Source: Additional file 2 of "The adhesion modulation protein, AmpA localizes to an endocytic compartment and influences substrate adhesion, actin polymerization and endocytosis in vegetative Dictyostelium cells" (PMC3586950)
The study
The authors compare growing (vegetative) Dictyostelium discoideum amoebae that are wild type, lack the ampA gene, or overexpress AmpA, and ask whether AmpA affects cell migration, substrate adhesion, the actin cytoskeleton and endocytosis.

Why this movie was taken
It is the wild-type reference for the assay on top of agar; matching movies show the knockout and the overexpresser. Cells were spotted on a very thin layer of 1% agar about 1 mm from a drop of folic acid, a chemoattractant, and imaging began about 4 h later. They were viewed from underneath with a 40x objective on an inverted confocal microscope. Single greyscale panel that appears to be transmitted light; no fluorescent marker is mentioned. Methods give one image every 10 s for 5 min, which fits the 31 frames; playback is 2 frames per second. Scale bar 19 µm. The direction of the folic acid source is not marked in the frames.

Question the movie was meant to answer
How do wild-type cells behave on top of agar near a folic acid source, in shape, protrusions and any displacement?

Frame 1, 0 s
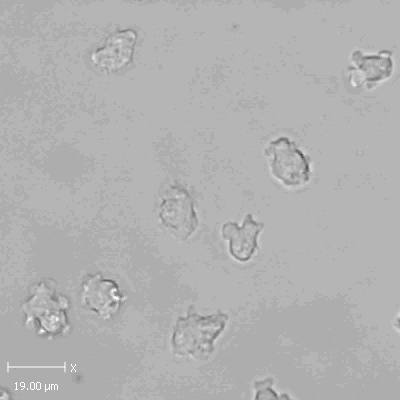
These are growing Dictyostelium amoebae, solitary hunters that crawl over soil and eat bacteria. They read folic acid, which bacteria release, as a sign of food: in other work, a G-protein-coupled folate receptor, fAR1 (PMC5969738), signals through Ras and related pathways to Arp2/3, whose branched actin networks push out pseudopods, while myosin II contracts the sides and rear. Progress also depends on adhesion firm enough to give traction yet weak enough to release. AmpA is being tested as a possible influence on this balance, and these wild-type cells on agar set the baseline.

About 4 h after plating near folate, the cells are scattered singly, roughly 14–20 µm long, with no streams or aggregates, as expected of vegetative amoebae. Most have uneven, active-looking outlines. One near the centre carries two separate projections from a rounded body, the upper-right cell has several blunt lobes, and the two at lower left bristle with short knobs. No common front is obvious, so several protrusions may be competing in each cell, as is typical of weakly polarised growing cells. Transmitted light cannot tell actin-filled pseudopods from pressure-driven blebs or macropinocytic ruffles, and one frame cannot show which projections are extending or whether any cell is travelling.

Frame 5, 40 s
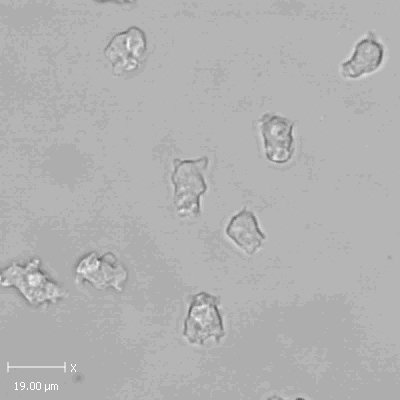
The amoebae are travelling, by pushing out short-lived protrusions and pulling the rear after them. The left central cell spreads a thin, pale lobe at its front by 30 s, then widens it into a broad leading edge as its body follows, advancing roughly 9 µm in 40 s. Its neighbour toward the upper right splits its front into two lobes at 20 s, then gathers up its narrow tail and becomes compact by 30 s. Actin assembly in front and myosin II contraction behind probably drive this cycle, though neither is labelled.

Several cells share a rough heading, consistent with a folate response, but the source is unmarked. The upper-left cell shifts sideways and the bottom-edge cell leaves the opposite way, which argues against simple stage drift.

Protrusion does not guarantee progress: the two-pronged cell loses both projections within 10 s and moves only about 3 µm. Its prongs may have been competing pseudopods or the rim of a closing macropinocytic cup.

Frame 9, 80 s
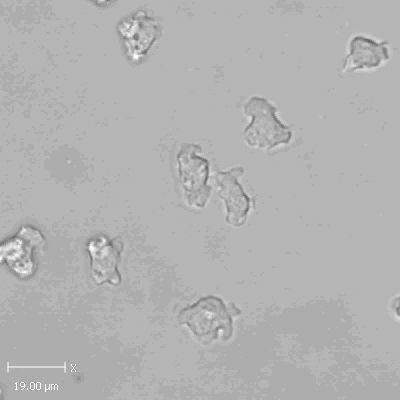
The amoebae keep crawling, and how far each gets depends on whether its body follows a new protrusion. The formerly two-pronged cell extends a narrow lobe at 50 s, draws most of it back by 60 s, then pushes out a rounder lobe into which its body flows. It gains about 12 µm, mostly in the last 20 s, ending beside the left central cell. The cell above these two pushes out a clear, necked lobe at 50 s; by 60 s the neck has opened and cytoplasm fills the front. Both could be actin-driven pseudopods, though the clear, necked form could also be a pressure-driven bleb.

The bottom-centre cell ends flattened, with lobes on several sides, and hardly moves; the upper-right cell also reshapes in place. Their protrusions probably compete, or their traction is poor. Because these two stay put, the shared heading of several others is real migration, consistent with a folate response but not proof. The left central cell trails a knobbly tail at 70 s that is gone by 80 s, suggesting rear retraction.

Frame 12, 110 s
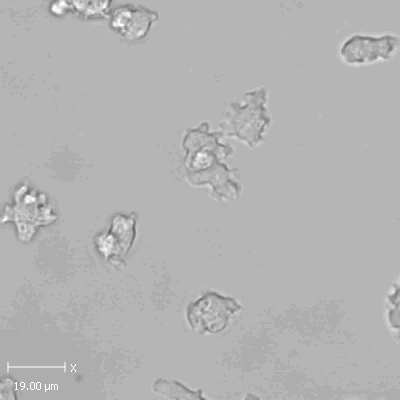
The amoebae keep sampling several directions, and they gain ground only where cytoplasm commits to one of them. The far-left cell moves about 12 µm along the heading shared by several neighbours. It is drawn out and flatter at 100 s, then bristles with knobs on all sides by 110 s, so it holds one polarity only briefly. The cell beside it, called centre-left from here on, pushes out a broad, clear lobe at 90 s, and its body follows about 7 µm. The bottom-centre cell extends a long arm at 90 s, withdraws it within 10 s and rounds up without travelling. That protrusion probably never gained firm adhesion, or lost out to other fronts.

The topmost cell swells a smooth, clear dome at 100 s that is gone by 110 s, which suggests a pressure-driven bleb. At 100 s the upper central cell also carries a clear, necked lobe set off by a line from its body; by 110 s the line is gone and the cell is ragged, so a bleb fits there too. The ragged lobes elsewhere look more like actin-driven pseudopods.

The left central and formerly two-pronged cells meet at 100 s and seem to overlap at 110 s. This is probably a chance collision with one crawling over the other, as their outlines give no clear evidence of fusion or engulfment.

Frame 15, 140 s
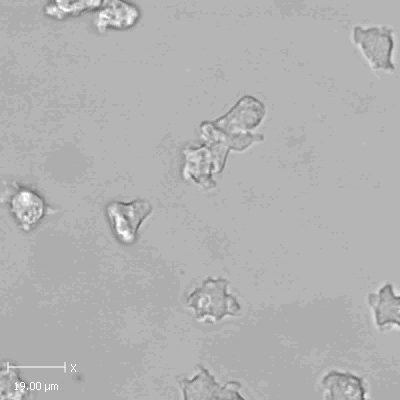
The amoebae keep alternating between spreading and contracting, and again only some convert this into travel. The centre-left cell becomes compact at 120 s, pushes out several small knobs at its front by 130 s, then by 140 s carries a broad, two-cornered front over a narrow rear, gaining about 7 µm. The knobs may have merged into one actin-rich front. The far-left cell spreads a flat lobe at 120 s but withdraws it and rounds up by 140 s, leaving thin projections that are probably retraction fibres, although filopodia are possible. It makes little net progress, so its earlier run was brief.

The two colliding cells remain in contact, and their crossing outlines at 130 s fit crawling over one another. By 140 s the upper central cell has joined the contact and elongated, its smooth, rounded end facing away. This could be repolarisation after collision, but it has hardly travelled.

The bottom-centre cell shows a bright ring, about 5 µm across at 130 s and smaller at 140 s, close to its rear edge. It could be a contractile vacuole, a macropinosome or a folded ruffle.

Cells entering along the bottom edge advance with the shared heading, consistent with a folate response, while the right-edge cell moves across it, so guidance looks loose.

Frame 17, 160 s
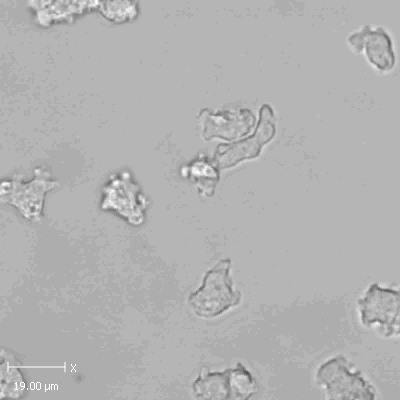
The colliding amoebae are separating intact, which supports the view that they crawled over one another without fusing. By 160 s three distinct outlines lie edge to edge. The middle cell is drawn into a bent band more than 25 µm long, reaching past its upper neighbour, while the lower one gathers into a compact, knobbly body. If I have followed identities correctly through the overlap, the upper cell has withdrawn its smooth end and spread sideways, so its suggested repolarisation did not last.

The centre-left cell shows competition between fronts being settled: one corner of its split front narrows to a thin, curved lobe at 150 s and is gone by 160 s, while the body advances roughly 7 µm. The lobe could be a losing pseudopod or a macropinocytic cup.

The bottom-centre cell replaces its star of lobes with one tapered protrusion opposite a rounded rear, but its body barely follows. Polarity can therefore appear within 20 s, before traction yields travel. The far-left cell spreads again, with several corners.

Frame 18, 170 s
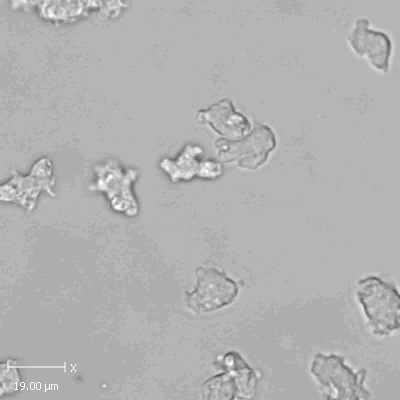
The lower amoeba pulls clear of the collision and turns its contraction into a new front. It is called lower central from here on, although the overlap leaves open which of the original cells it is. Compact at 160 s, it is about 20 µm long by 170 s, with its leading lobes roughly 7 µm further out and a rounded lobe at the rear beside its former neighbour. It heads largely across the direction its neighbours share, so leaving the contact may have set this course more than folate did. Its outline is now separate and intact, further evidence against fusion. The middle cell withdraws its long arm by about 6 µm and broadens, so that extension was exploratory and gave no lasting travel.

The centre-left cell regains a front–rear axis, with a wide, lobed front and a narrow, knobbly rear, and advances about 4 µm; myosin II probably squeezes the rear forward. The bottom-centre cell does the reverse: its tapered protrusion collapses into a broad body with a faint, thin rim, so its polarity was short-lived.

The far-left cell swells a smooth, rounded lobe while keeping thin spikes nearby. This could be a bleb or a pseudopod.

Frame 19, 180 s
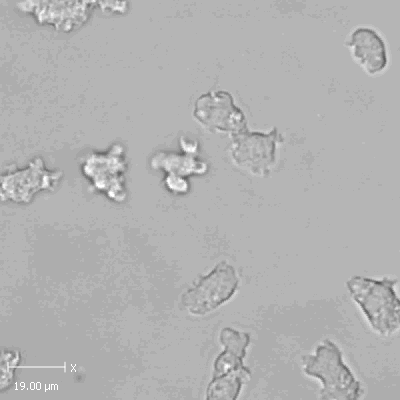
The lower central amoeba keeps travelling even though its polarity breaks up into several competing protrusions. It pulls in its rear lobe by about 5 µm and its body shifts roughly 4 µm, directly across the heading its neighbours share, opening a clear gap from the middle cell. It also pushes out a rounded lobe on one flank and a forked, cup-like lobe on the other. The forked lobe could be a macropinocytic cup, common in growing cells, or a splitting pseudopod; no fluid uptake is visible.

The centre-left cell advances about 6 µm while its narrow rear shortens into a compact, knobbly body, consistent with myosin II-driven retraction. The middle cell draws in its remaining arm and becomes squarer, still touching its upper neighbour.

The bottom-centre cell stretches to about 20 µm but hardly travels, and the upper-right cell rounds up in place, so shape change and traction remain uncoupled. The far-left cell's smooth lobe gives way to pointed projections within 10 s, slightly favouring a bleb.

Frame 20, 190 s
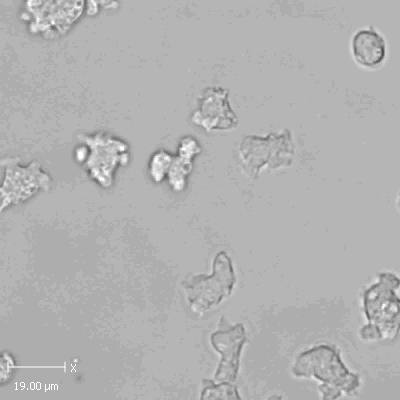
The collision has now fully resolved: the middle and upper amoebae part with separate, intact outlines, so their contact was reversible. The upper cell becomes more compact as the middle one spreads about 4 µm away, across the shared heading. This could be repulsion after contact or just a chance new front.

The lower central cell absorbs its rear lobe and swells a rounded lobe on its leading side, yet barely travels. Its forked lobe has closed into a knob, and a small round spot appears in the body near where the rear lobe merged. Macropinocytic cup closure could explain the fork, and the spot may be a vacuole, but neither shows uptake.

The centre-left cell broadens yet advances roughly 5 µm along the shared heading, so it keeps its course even as it puts out knobs on both flanks. The bottom-centre cell pushes out a smooth, narrow arm while its body stays put, another protrusion awaiting traction. The upper-right cell becomes nearly circular, probably through even cortical tension and weak adhesion; early mitotic rounding is possible but unsupported.

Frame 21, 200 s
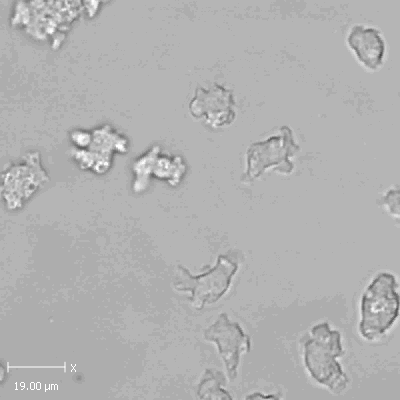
The lower central amoeba commits to the lobe it swelled at 190 s and resumes travel. Its body shifts about 6 µm, still across the shared heading, its upper rear lobe is absorbed, and the leading lobe lengthens into a finger with a smaller projection opposite. Actin-driven extension probably holds this front while myosin II gathers the compact, knobbly rear, though a bleb may have started it.

The centre-left cell draws in its pointed lower end and advances 3–4 µm, with two lobes flanking a deep cleft. These could be rival pseudopods or an open macropinocytic cup.

The bottom-centre cell widens its smooth arm and extends a thin, forked lobe on the other side. Its body stays between them, so competing fronts may be limiting progress here as much as poor traction.

The upper-right cell elongates again, which makes early mitotic rounding unlikely. The gap between the former collision partners widens, yet the upper cell merely gathers into a spiky, compact body.

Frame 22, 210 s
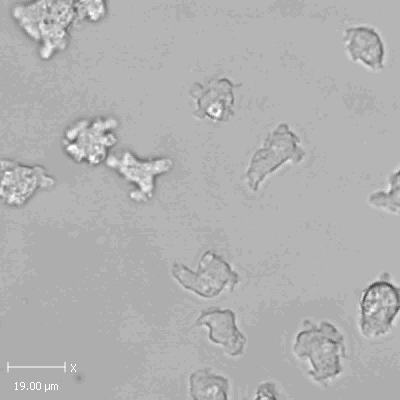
The lower central amoeba keeps travelling but reorganises its front. Its body shifts about 5 µm, still mainly across the shared heading, while a new blunt lobe reaches toward the centre-left cell, and its compact, knobbly rear is drawn out into a smooth trailing arm. The finger I called its committed front at 200 s seems to have become, at most, a side lobe. Cytoplasm can probably be redirected into a rival pseudopod within 10 s.

The centre-left cell shifts about 3 µm and replaces its two broad lobes with short lobes all round. No large vacuole appears at the former cleft, so macropinocytosis remains unproven.

The small cell beneath the bottom-centre cell shortens its narrow tail by about 9 µm as its body advances, consistent with myosin II contraction and adhesion release. The bottom-centre cell loses its broad arm, and its forked lobe becomes one smooth arm. Dominance has probably switched between fronts, yet the body barely moves.

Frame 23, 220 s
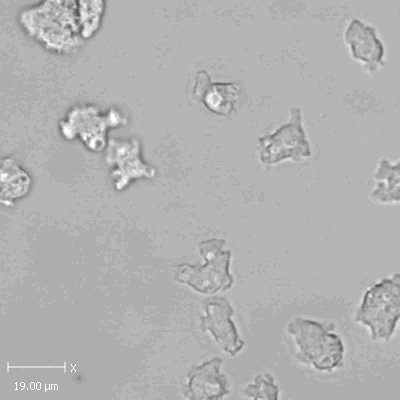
The lower central amoeba now commits to the lobe it sent toward the centre-left cell: the lobe widens into a broad front, its trailing arm shortens by about 5 µm, and its body shifts about 5 µm. For the first time in 40 s this step also gains a little along the shared heading, though it is still mostly across it. This supports the redirection suggested at 210 s.

The centre-left cell also advances, about 4–5 µm, as its many short lobes reduce to two opposite bulges. A round structure about 3 µm across becomes clearer at its rear; a contractile vacuole is plausible, but so is a macropinosome. The far-left cell, now partly outside the field, withdraws the lobe facing its neighbours by about 7 µm and rounds off, consistent with myosin II-driven retraction.

The middle cell retracts its long arm and raises a narrow finger from a squarer body, so its axis turns. The upper cell swells a clear, rounded lobe, either a bleb or a pseudopod. The bottom-centre cell lengthens a second lobe beside its existing arm, reviving competition with little travel.

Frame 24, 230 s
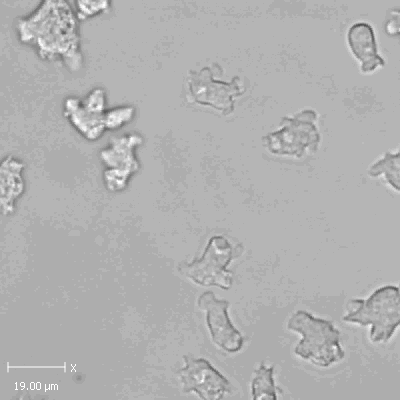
The lower central amoeba does not sustain the commitment I described at 220 s. It withdraws its trailing arm by about 5 µm, but the front facing the centre-left cell breaks into small lobes, a knob appears on another corner, and the body shifts only about 2 µm. Rear retraction, probably driven by myosin II, thus continues without a dominant front.

The centre-left cell draws its rear forward by about 4 µm while extending a new leading lobe and lengthening a side lobe, so it advances with rival fronts. The round structure at its rear is no longer visible. Contractile vacuole discharge would fit, but so would a shift in focus.

The upper cell's clear lobe gives way to a fringe of short projections, slightly favouring a bleb. The middle cell broadens its finger into a wider lobe. The upper-right cell becomes a smooth, rounded body with a pinched, knobbly end, but barely travels: it has gained polarity, apparently without useful traction.

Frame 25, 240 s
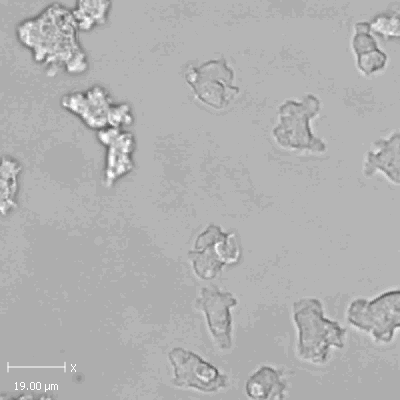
The amoebae keep switching which protrusion they use, and two of them make new contacts. The lower central amoeba narrows into a polarised form: a lobe reaches the rear of the centre-left cell while its own rear thins to a short, tapered tail. Its body shifts only 2–3 µm, so the front it lost at 230 s has partly re-formed. The centre-left cell pushes a leading lobe about 2 µm further and contracts its side lobe into a knobbly bulge, probably settling the rivalry between its fronts.

The upper-right cell's smooth, rounded body becomes three bulges separated by constrictions, as another cell moves in and touches one end. Cortical contraction is likely; two waists formed within 10 s do not suggest cytokinesis.

The bottom-centre cell withdraws its thin projection by about 3 µm and forms a curved, cup-like lobe on the opposite flank, a good macropinocytosis candidate, though an overlapping pseudopod could look the same. The middle cell gathers in one ragged side and extends a blunt lobe about 5 µm, with its body partly following.

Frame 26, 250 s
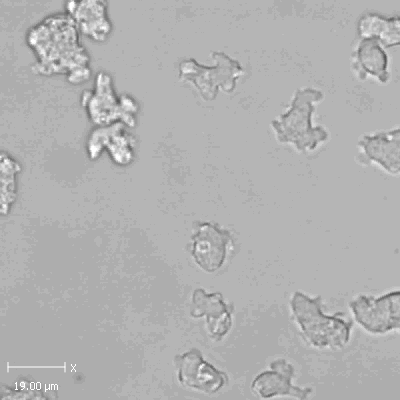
The amoebae again redirect their fronts. The centre-left cell loses the leading lobe it was extending at 240 s and, within 10 s, pushes a finger about 8 µm long along a new axis, with a knob on one flank and a forked lobe on the other. Actin assembly has probably shifted to a rival site, so the competition I thought was settling has reopened. Contact from the cell behind may contribute, but earlier switches occurred without it.

That follower, the lower central cell, draws in its tapered tail by about 6–7 µm while its body advances roughly 4 µm, consistent with myosin II contraction and adhesion release. It leaves a two-pronged rear, and the border between the cells stays distinct.

The bottom-centre cell's cup-like lobe disappears as the cell rounds up, and a ring about 3–4 µm across appears inside. A macropinosome is plausible, but it lies across the cell from the cup, so a contractile vacuole fits too.

The upper-right cell's three bulges merge into one smooth oval, further evidence against cytokinesis.

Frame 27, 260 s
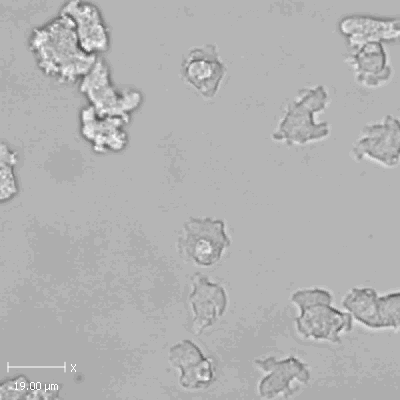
The two touching amoebae keep moving in file, and this time the new front holds. The centre-left cell's finger widens as cytoplasm enters it, its tip and body advance about 5 µm until it meets the large cell ahead, and its flank fork rounds into one lobe. The follower gathers its two prongs into a knobbly mass and moves up about 4 µm, probably through myosin II contraction. Its front now cups the leader's rear, but their border stays distinct, so I see no fusion.

The upper cell of the former collision, upper-centre from here on, does the opposite, contracting from about 20 to 13 µm around a domed body with a thin fringe. The bottom-centre cell re-spreads with angular corners; its ring becomes a bright, uneven patch, still not identifiable as a vacuole.

At lower right, a cell forms a clear, rounded cap set off by a line from its granular body. The line could be old cortex left beneath a bleb, as seen with actin and membrane markers in cells under agarose (PMC6375592), but a pseudopod or fold is possible.

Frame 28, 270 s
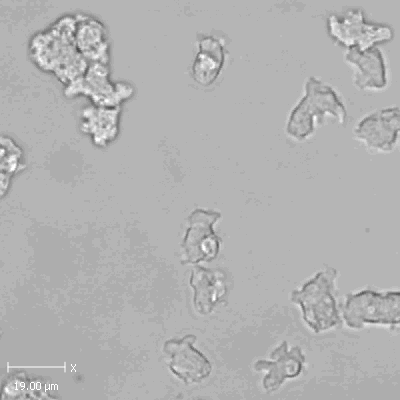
The leading amoeba of the file is checked where it meets the large cell, so its front is diverted and the file slows. A new blunt lobe about 5 µm long spreads sideways beneath the large cell, while the leader's original tip gains nothing and its rear comes up about 3 µm. Contact probably favours actin assembly at freer edges. The follower narrows and gains only about 2 µm, and its cupped front flattens into a shorter, still distinct border. Ahead of them, the large cell's neighbour draws in its extended end and rounds up.

The lower-right cell loses both its clear cap and the line beneath it within 10 s. Granular cytoplasm fills that region and a narrower tip reaches about 6 µm further, which favours a bleb whose old cortex broke down, though a filling pseudopod fits too.

The bottom-centre cell's bright patch resolves into a ring again, so the change at 260 s was probably focus rather than vacuole emptying. Meanwhile the cell extends a clear front lobe. The upper-centre cell withdraws its fringe and becomes a narrow oval with a clear cap.

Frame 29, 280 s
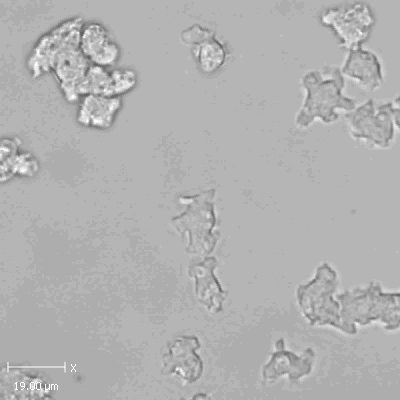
The blocked leader of the file now turns across its old heading. Granular cytoplasm fills its lobe on the free side, away from the large cell, supporting diversion toward open edges. The lobe I saw beneath the large cell at 270 s evidently did not become the front; the pointed process there now may belong to the large cell. The follower draws in its rear by about 6 µm, becomes compact and advances 4–5 µm, probably through myosin II contraction, with its border against the leader intact.

The bottom-centre cell converts its clear front lobe into travel: its front reaches about 6 µm further, its rear follows about 3 µm and the body spreads. Its ring disappears, so contractile vacuole discharge is possible, but spreading or focus could also hide it.

The upper-centre cell's clear cap swells sideways, with a line separating it from a rounded, granular body. This favours a bleb, though a pseudopod remains possible.

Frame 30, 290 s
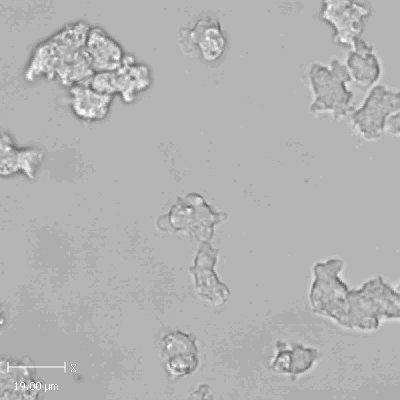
The file now breaks up, because the diverted leader commits to its new axis and the follower does not turn with it. The leader's front gains about 5 µm toward open agar, its rear withdraws 3–4 µm from beneath the large cell, and knobs appear on both flanks. The follower, now rounded, advances about 3 µm toward the space the leader vacated and the large cell's margin. Their borders remain distinct. The large cell's edge recedes about 5 µm along with the pointed process, supporting my guess that the process was its own.

The bottom-centre cell loses its front–rear axis: it contracts from about 20 to 16 µm, and clear, rounded lobes swell on separate sides, some set off by lines. Myosin II contraction probably raised internal pressure and drove blebs, though pseudopods remain possible. The small cell behind extends about 5 µm to touch it.

The upper-centre cell's granular body moves about 4 µm toward its former clear cap, now a thin fringe, so that lobe did lead some displacement.

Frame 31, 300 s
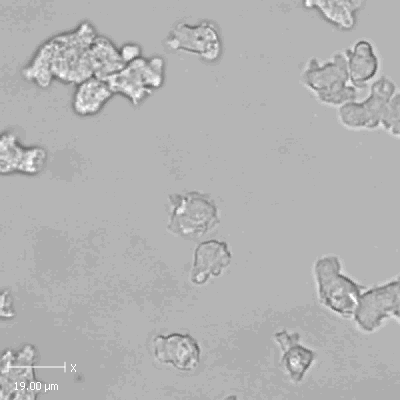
The former file leader keeps its new axis, so this turn becomes real travel. Its front gains about 4 µm over open agar and broadens, while its rear narrows and slides roughly 5 µm along the follower, until the long border they shared shrinks to a small contact at one corner. Short spikes where its flank knob was are probably retraction fibres, though filopodia are possible. A smooth, round lobe beside it could be a bleb, but its owner is unclear. The follower tapers toward the large cell and gains only about 2 µm.

The bottom-centre cell's clear lobes vanish within 10 s, leaving a round body with a thin, ragged fringe. That favours blebs retracted by myosin II beneath a rebuilt cortex, then renewed actin protrusion. The small cell behind draws in its rear by about 7 µm, but its front gains nothing. In the upper-centre cell, granular cytoplasm fills the former fringe.

Over these 5 min, wild-type cells travel in loosely guided bouts, with protrusion far more frequent than lasting progress.

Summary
Growing amoebae move by extending competing fronts, then letting the body follow one. In other work, Arp2/3-driven actin assembly pushes the front, myosin II contracts the rear, and adhesion that can release gives traction.

At 0 s the cells are single and lobed. In the first 70 s all eight fully visible cells shift the same way, by about 4–17 µm. By 160 s three colliding cells lie edge to edge with intact outlines; they part by 190 s. The lower central cell then crosses the shared heading to reach the centre-left cell, touches it at 240 s and follows it, until the leader meets a larger cell or cluster and turns at 270–300 s.

Comparing distant frames corrects my step-by-step account. The bottom-centre cell, which I often described as barely moving, gained about 40 µm over 5 min through small advances. After 210 s the upper collision cell moved about 20 µm along the heading and the middle one about 30 µm diagonally to it. The upper-right cell ended only about 4 µm from its start, which argues against stage drift.

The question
On agar, wild-type cells change shape within 10 s between compact, spread, many-lobed and briefly elongated forms. They extend blunt lobes, narrow arms and small knobs in several directions, and rarely keep one front for long. Many still achieve net displacement: the bottom-centre cell averages roughly 8 µm/min, and the lower central cell ends about 45 µm from its 160 s position, while the upper-right cell barely travels. Guidance is loose: the lower central cell moved almost 30 µm sideways before 230 s with little gain along the common heading.

The movie answers the question partly. Shape, protrusion and displacement are clear. Folate guidance is only suggested, because the source is unmarked and there is no folate-free control. Adhesion and AmpA's role are not shown.

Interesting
1. Some protrusions may be blebs. Clear lobes, several bounded by a line, appeared at 100 s and again at 260–290 s, and vanished or filled within 10–20 s. Other work found that Dictyostelium prefers pseudopods under buffer and blebs under stiff agarose (PMC7007555), so blebs in cells on top of agar would be notable. Confidence is moderate. Image F-actin and a membrane marker at about one frame per second, and inhibit myosin II: blebs should start without actin and become rarer.

2. Contact may steer cells and gather them. The cells are single at 0 s but form touching groups by 300 s, and the file leader turned after meeting a cell or cluster. This could reflect cohesion, converging paths or contact following, which is known in a Dictyostelium mutant that lacks chemotaxis (PMC7213982). Confidence in the grouping is good, in the cause low. Compare turning with and without contact across densities, without folate and in cohesion mutants.

3. A bright ring came and went twice in the bottom-centre cell, at 130–140 s (up to 5 µm across) and 250–270 s (3–4 µm at first). It may be a contractile vacuole or a macropinosome. Confidence is low, since focus could explain it. Use a vacuole marker with fluorescent dextran, in z-stacks.

